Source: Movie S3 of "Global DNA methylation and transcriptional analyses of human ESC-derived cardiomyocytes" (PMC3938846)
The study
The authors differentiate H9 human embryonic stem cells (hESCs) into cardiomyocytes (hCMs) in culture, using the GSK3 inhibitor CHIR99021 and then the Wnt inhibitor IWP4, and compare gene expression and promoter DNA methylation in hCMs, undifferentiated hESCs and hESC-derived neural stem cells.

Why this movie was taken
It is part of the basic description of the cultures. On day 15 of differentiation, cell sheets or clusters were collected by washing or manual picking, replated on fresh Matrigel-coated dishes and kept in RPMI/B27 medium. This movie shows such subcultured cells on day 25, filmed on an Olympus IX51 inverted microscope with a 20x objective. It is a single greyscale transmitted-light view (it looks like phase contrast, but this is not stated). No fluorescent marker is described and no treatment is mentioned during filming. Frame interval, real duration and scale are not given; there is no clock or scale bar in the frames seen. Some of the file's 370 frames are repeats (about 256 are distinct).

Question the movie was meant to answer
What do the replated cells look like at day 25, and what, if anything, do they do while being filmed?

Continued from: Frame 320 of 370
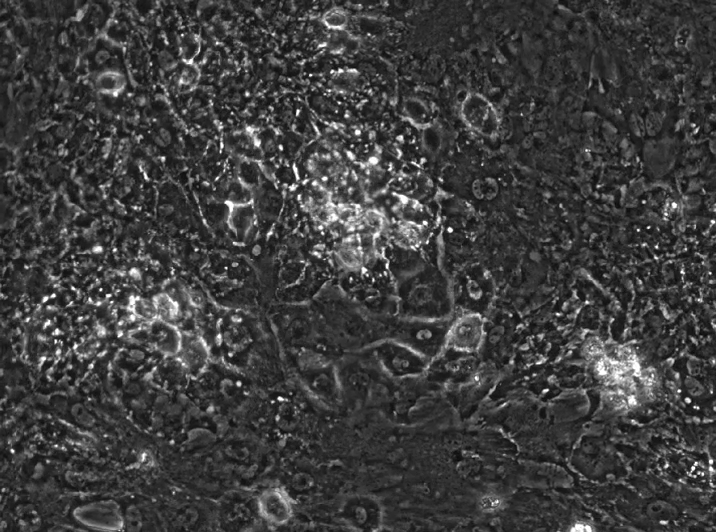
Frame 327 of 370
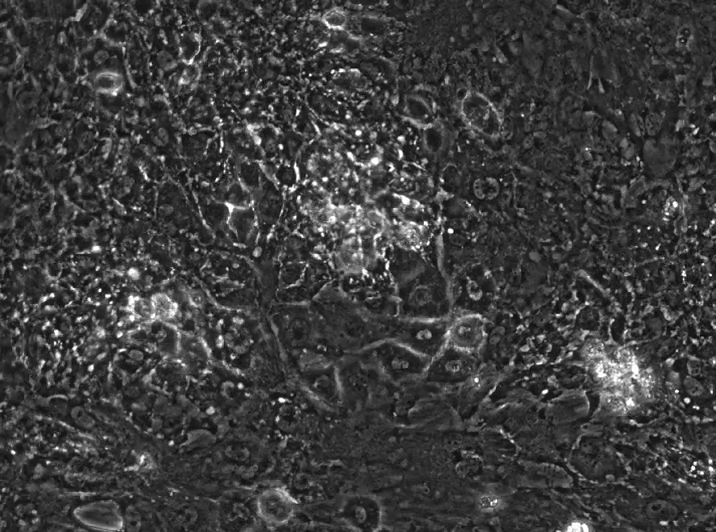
The layer relaxes a third time. The right-hand mound and the lower part of the central mound return nearly to rest, the ring-shaped cell and the nucleus on the far side of the central mound move apart as they are released, and the bright junction and small round body swing back together past their resting places. The lower-left mound again lags, and its rims fade as it returns.

Cross-bridges are probably detaching as calcium is cleared, with stretched neighbours and matrix attachments pulling the tissue back. The junction and round body keep nearly the same distance from each other, so they are carried by their surroundings; this is not a single cell shortening between them. Their overshoot, seen in every beat, probably comes from neighbours on the other side relaxing later and still pulling.

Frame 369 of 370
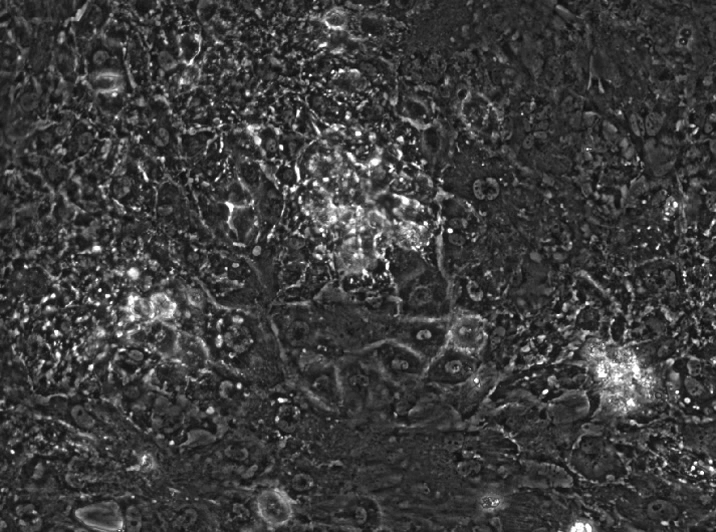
The layer completes its third relaxation within about 12 to 15 frames and then rests to the end. The lower-left mound, the junction, the round body and the cells beside the flat area settle at their resting positions; the oval cell beyond the central mound loses its bold rim, and nuclei below the lower-left mound become clearer. No fourth contraction begins, and none is due, because only about 79 frames have passed since the third one started.

Over the recording, the replated cells stay attached and beat three times, with contractions starting about 109 and 112 frames apart, each taking somewhat less than half of the cycle. A very small drift of the whole field builds up from one rest to the next without resetting, and the intervals differ, which argues against one beat being replayed. Coupled, spontaneously active cardiomyocytes are by far the likeliest cause. The rate in beats per minute, the pacemaker site and which individual cells generate force remain unknown.

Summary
The culture works as an attached, beating sheet in which force made by some cells moves others through junctions and Matrigel adhesions. In cardiomyocytes generally, spontaneous depolarization raises calcium, sarcomeres shorten, and calcium clearance lets them relax; the movie shows only the mechanical outcome.

The replated cells form a mixed layer of broad, flat cells and thick multicellular mounds, probably remnants of transferred clusters. The layer rests at first, then contracts three times, starting near frames 70, 179 and 291. Each contraction begins within a few frames, reaches its full shape about 20 to 25 frames later, starts to relax after about 26 frames and is nearly back at rest after about 48. More than half of the layer moves, by up to about an eighth of a large nucleus's width. The central mound shortens by roughly 3% while the strip of tissue between it and the flat cells lengthens. The steps near frames 107, 216 and 327 are relaxations. Between beats the layer recovers the same resting shape for about 60 frames. There is no migration or detachment.

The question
Largely answered. At day 25 the cells are attached, spread and crowded, with clear nuclei and borders in places, and the layer beats slowly relative to the length of the recording, without any described stimulus. Contraction and return are both visible in all three cycles, with neighbours moving in different directions, which stage drift or focus alone does not explain. Starts 109 and 112 frames apart, and a tiny drift that accumulates without resetting, argue against a replayed clip.

The frame interval is unknown, so no rate in beats per minute or duration in seconds follows. Without a marker or visible striations, the movie does not identify the cardiomyocytes, their proportion or the pacemaker. Onset differences between mounds are too close to the spacing of distinct frames to give a conduction speed.

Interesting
1. The paired cells of the lower-left mound are first pulled away from the central mound and then reverse toward it within every contraction. Neighbouring groups may compete, with stronger cells stretching weaker ones; multiphasic contraction of this kind is known in stem-cell-derived cardiomyocyte monolayers on rigid dishes and largely disappears on soft gels (PMC9299844). Sure of the movement, moderately sure of the cause. Test: replate on a soft hydrogel and combine displacement mapping with calcium imaging.

2. Relaxation is not synchronous: the right-hand mound lets go first, the central mound next and the lower-left mound last, in all three beats, while the bright junction and round body overshoot together. Cells could differ in action potential length or calcium clearance, or the tissue could differ in stiffness. Confident in the order, unsure of the cause. Test: voltage and calcium imaging of the same mounds, then blebbistatin, which should abolish the movement while leaving calcium transients.

3. Two oval nuclei lie side by side in the layer beyond the oval cell (frames 200, 289), one with a lengthwise groove. They could belong to one binucleated cell, suggesting division without cytokinesis, or simply to two neighbours. Low confidence, because no border is resolved. Test: DNA, membrane and troponin staining, with EdU to detect recent DNA synthesis.

